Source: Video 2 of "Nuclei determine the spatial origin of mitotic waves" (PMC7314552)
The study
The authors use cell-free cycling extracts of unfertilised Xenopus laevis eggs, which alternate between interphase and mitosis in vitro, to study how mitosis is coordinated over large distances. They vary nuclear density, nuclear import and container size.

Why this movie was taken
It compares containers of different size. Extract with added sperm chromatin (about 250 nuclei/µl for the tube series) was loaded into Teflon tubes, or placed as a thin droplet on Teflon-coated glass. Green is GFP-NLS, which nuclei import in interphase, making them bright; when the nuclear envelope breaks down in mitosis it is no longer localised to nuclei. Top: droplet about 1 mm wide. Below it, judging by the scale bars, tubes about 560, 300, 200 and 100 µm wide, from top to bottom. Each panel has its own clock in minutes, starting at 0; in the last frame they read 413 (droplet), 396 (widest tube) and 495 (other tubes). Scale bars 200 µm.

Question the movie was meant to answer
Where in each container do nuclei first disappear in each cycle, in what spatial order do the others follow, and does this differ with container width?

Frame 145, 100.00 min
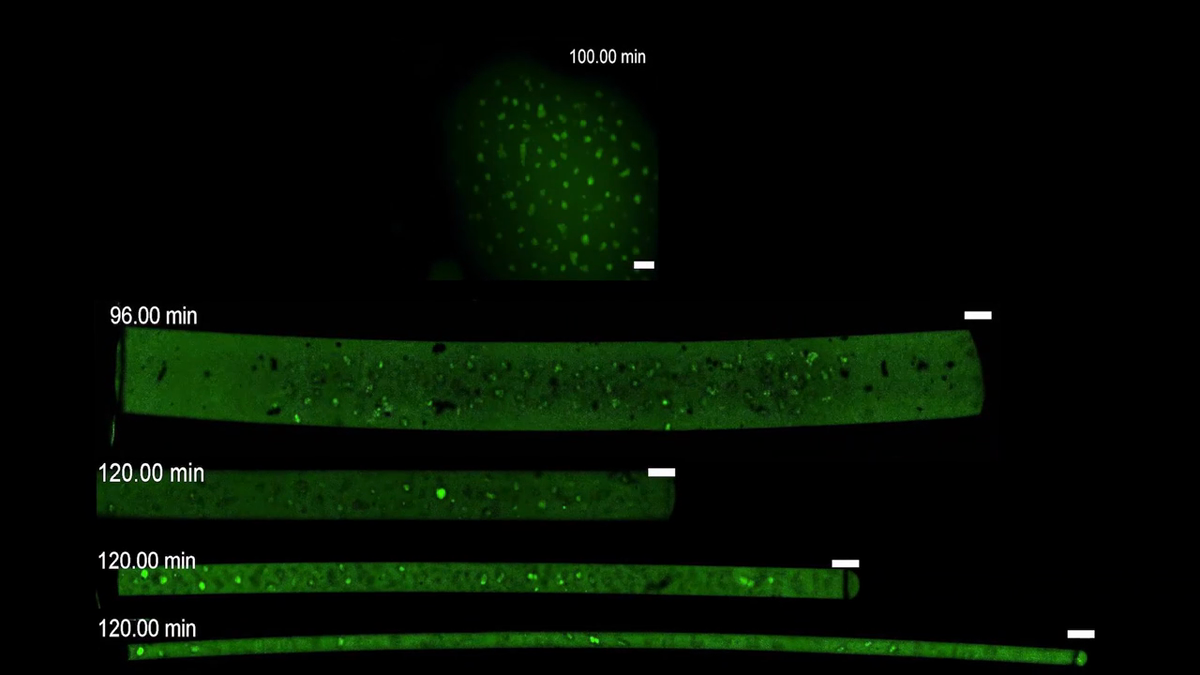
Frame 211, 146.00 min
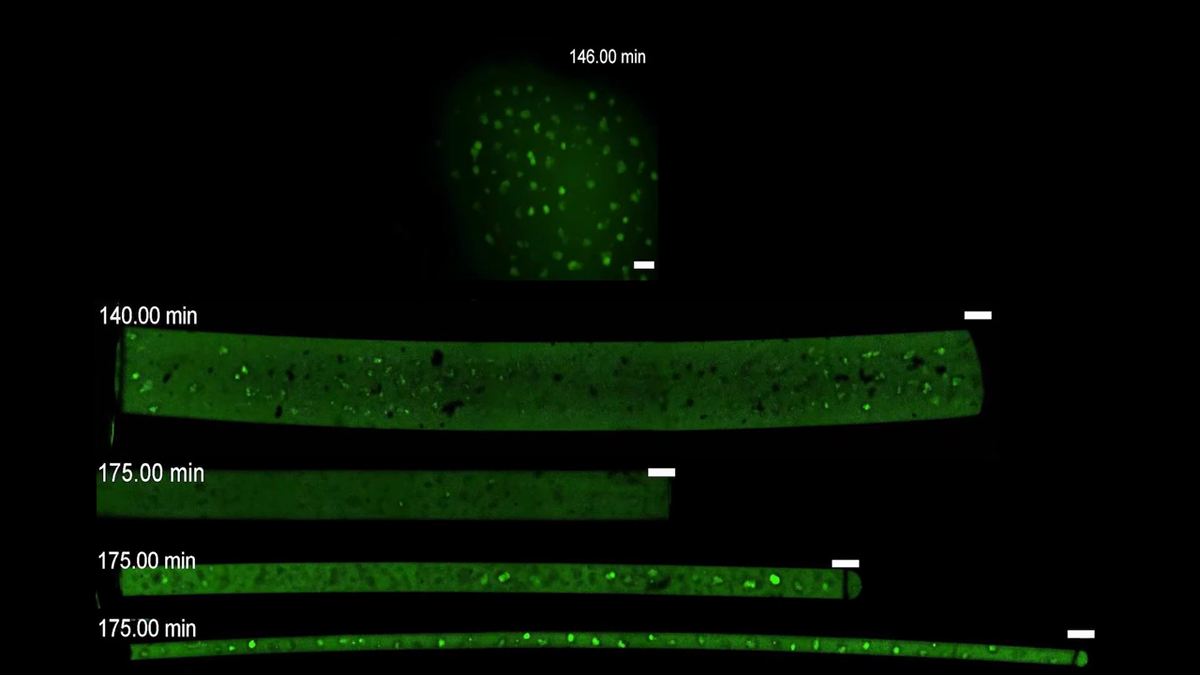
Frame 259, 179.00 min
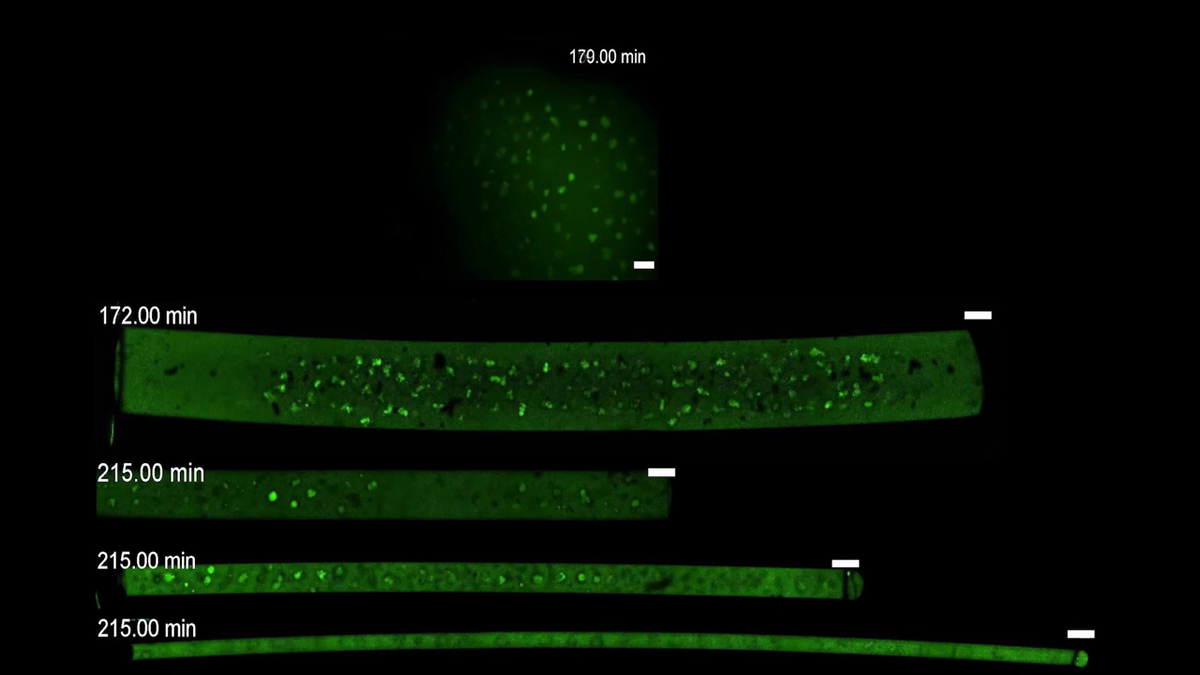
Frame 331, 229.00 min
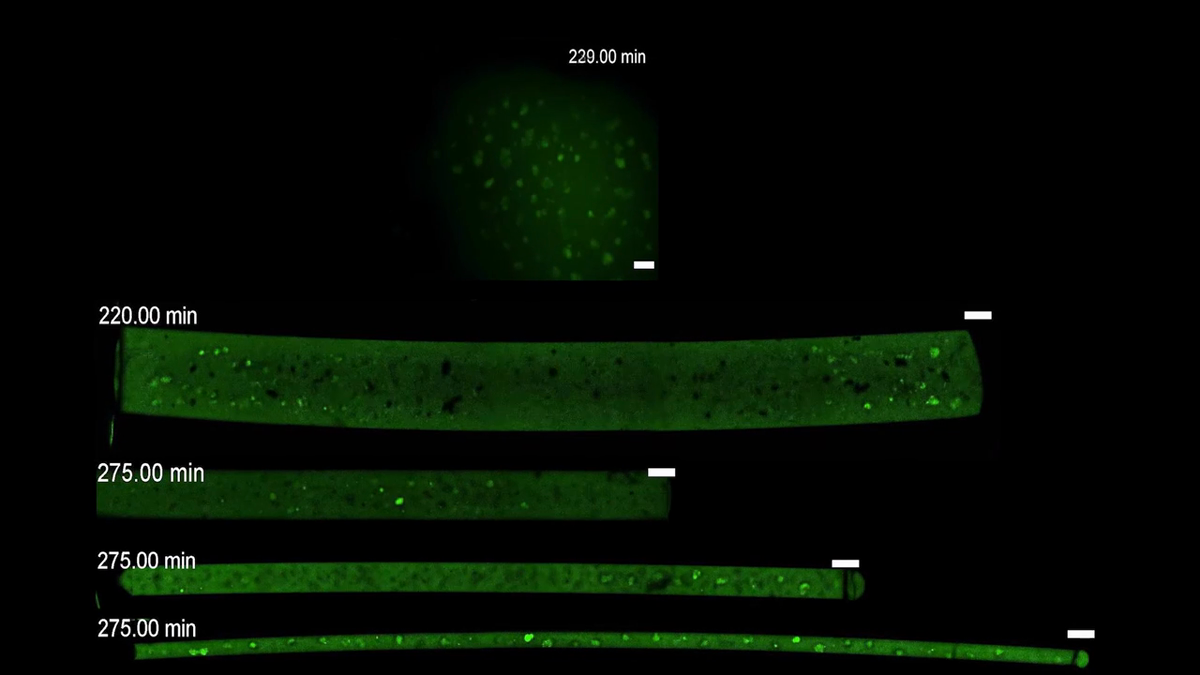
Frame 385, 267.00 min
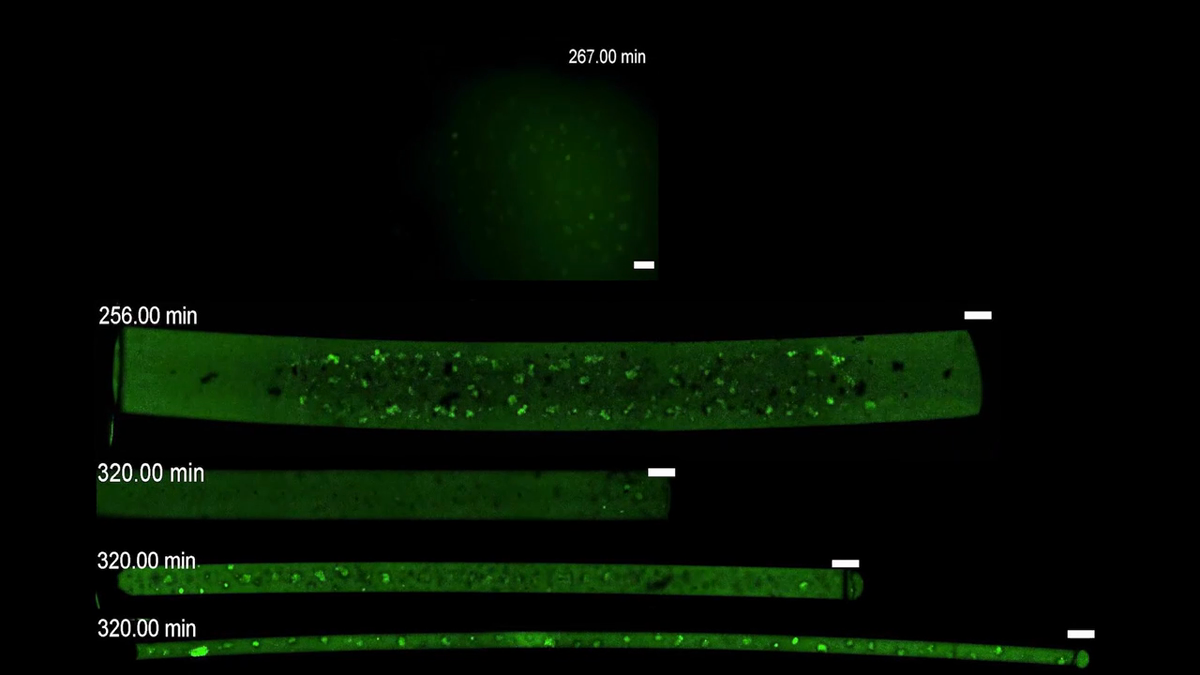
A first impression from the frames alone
The droplet reverses the direction of its mitotic order, from centre-first to edge-first. Seen: at about 79, 117 and 154 min the interior has emptied while rim nuclei persist. At 200 min loss is mixed, with an interior patch and the rim both empty. From 246 min onward (292, 350, 404-413 min) the outer nuclei go first and an inner, off-centre group is last each time. Import also returns at the rim first from 213 min. Inference: the dominant pacemaker moved within one continuous sample, through a crossover cycle with two origins. Slow changes such as evaporation, oxygen supply, nuclear growth or nuclear redistribution could shift the balance. This is a within-sample switch, so preparation differences cannot explain it.

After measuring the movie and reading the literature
Droplet's mitosis becomes edge-led, after a mixed start
In the one droplet filmed, nuclei in the middle and along part of the edge enter mitosis at nearly the same time at first, and over later cycles most of the visible edge comes to lead while the middle goes last, so it is a gradual drift to edge-led mitosis, not a clean reversal.

Tests the claim needs but which cannot be run here: a second droplet, a whole-droplet view and a z-stack. This is one droplet with its right and lower sides cut off.

Egg extract enters mitosis in waves that begin where the clock runs fastest. The source paper holds that wide containers favour the boundary and cites this droplet. The first reader saw the order reverse from centre-first to edge-first.

I timed nuclear breakdown in 99 distinct images, 4.2 min apart. The late half of the claim holds: breakdown runs from edge to interior in 4 of 4 mitoses from M5 to M8 (rho 0.48 rising to 0.80; per-nucleus intervals above zero).

The early half does not hold as written. In 3 of 3 mitoses from M2 to M4 there is no overall relation to edge distance. An inner patch does empty early, clearly at M4 (0 of 5 patch nuclei left against 24 of 36 elsewhere). But once the choice of patch is corrected for, it is significant in 1 of 3 early mitoses (M4, p 0.025), and the left rim is early too. Much of the 'persisting rim' was the image cut, or the upper-right rim alone.

Split by sector, the core ends 12-21 min behind 3 of 4 visible rim sectors by M8. Only the upper-right shows a consistent earlier core lead that then reverses, and it does so at M7, not at 246 min. The left and upper-left begin nearly tied, and the top shows no trend.

Seen, then, is a drift from mixed, near-synchronous mitosis to an edge-led order. The inference is gradual boundary takeover as the interior cycle lengthens more (core/left 40.0/40.4 min for M3-M4, 53.7/46.7 for M4-M5). An early internal pacemaker that lost is possible. The cause is untested: nuclear density in the patch is lowest at M4 and higher later, but on 5-10 nuclei and with misfits. Focus change during spreading and evaporation remain open. M9 has the opposite sign but is cut short.

This fits what is known. The paper predicts transient coexistence and reports convergence to boundary waves in thick tubes, with periods lengthening over time. PMC7755385 shows edge sources growing to dominate extracts without sperm, while nuclear sources win with sperm. None of the figures opened plots the droplet. What remains is a small qualification: this droplet is boundary-led in its later cycles, not clearly in its first.

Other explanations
1. Near-synchrony or loading phase offsets at first, with boundary waves simply emerging later and no internal pacemaker. For: M2-M3 finish within two images and the corrected scan is not significant. Against: M4's early patch (p 0.025) and upper-right lag. About 40%; this is one form of gradual takeover.
2. Focus or depth: the droplet spreads (left 25% contour x 120 to 101) and dims, and no z data exist. For: left/top and upper-right late counts sit on a floor of false peaks. Against: visible left nuclei vanish and re-form each cycle. About 15% as the main cause.
3. Evaporation, oxygen or temperature at the edge making it faster. Cannot be tested here; about 20% as cause.
4. Waves from the unseen lower or right droplet producing the early patch. The M4 patch opens towards the lower right, so possible; about 15%.
5. Clean whole-droplet reversal, as first written: about 5%; a consistent prior core lead is seen in 1 of 4 rim sectors.
These overlap and do not sum to one.

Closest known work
PMC7314552 (source, opened): boundary and internal pacemakers compete, coexist transiently, and 560 µm tubes converge to boundary waves. Same principle; differs only in that the droplet is described as boundary-led without a cycle-by-cycle history.
PMC7755385 (opened): sources mapped cycle by cycle in wells of Xenopus extract; without sperm, two edge sources grow to dominate over several cycles; with sperm, nuclear sources increasingly win. Same kind of within-sample takeover; differs in winner when nuclei are present, container and reporter.
PMC11237086: abstract only, not opened; trigger wave speed versus cytoplasm concentration.
What is left as new: the early mixed cycles and per-sector timing of this single nucleus-filled droplet.

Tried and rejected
Clean centre-first to edge-first reversal: not supported by rim sector (1 of 4). My own stronger first reading, two established pacemakers in M2-M4, was cut back after the patch-selection test (1 of 3 significant). Single plane-wave sweep: R2 0.03-0.17 except M7 0.34. Bottom row as edge: it is the field cut. The core-versus-rest rank tests are not significant in M2, M3, M5, M6, M7, and left/top versus rest in none of 7. M9 gives rho -0.24 to -0.35, the wrong sign, but the file ends with nuclei still present, so it cannot be scored. The size of the M4-M5 core slowing depends on the rim zone (4.5 min left, 9.5 upper-left; about 7). Two tube movies cannot test the claim. Four searches found no closer paper. Could not be run: whole-droplet view, z-stack, second droplet.

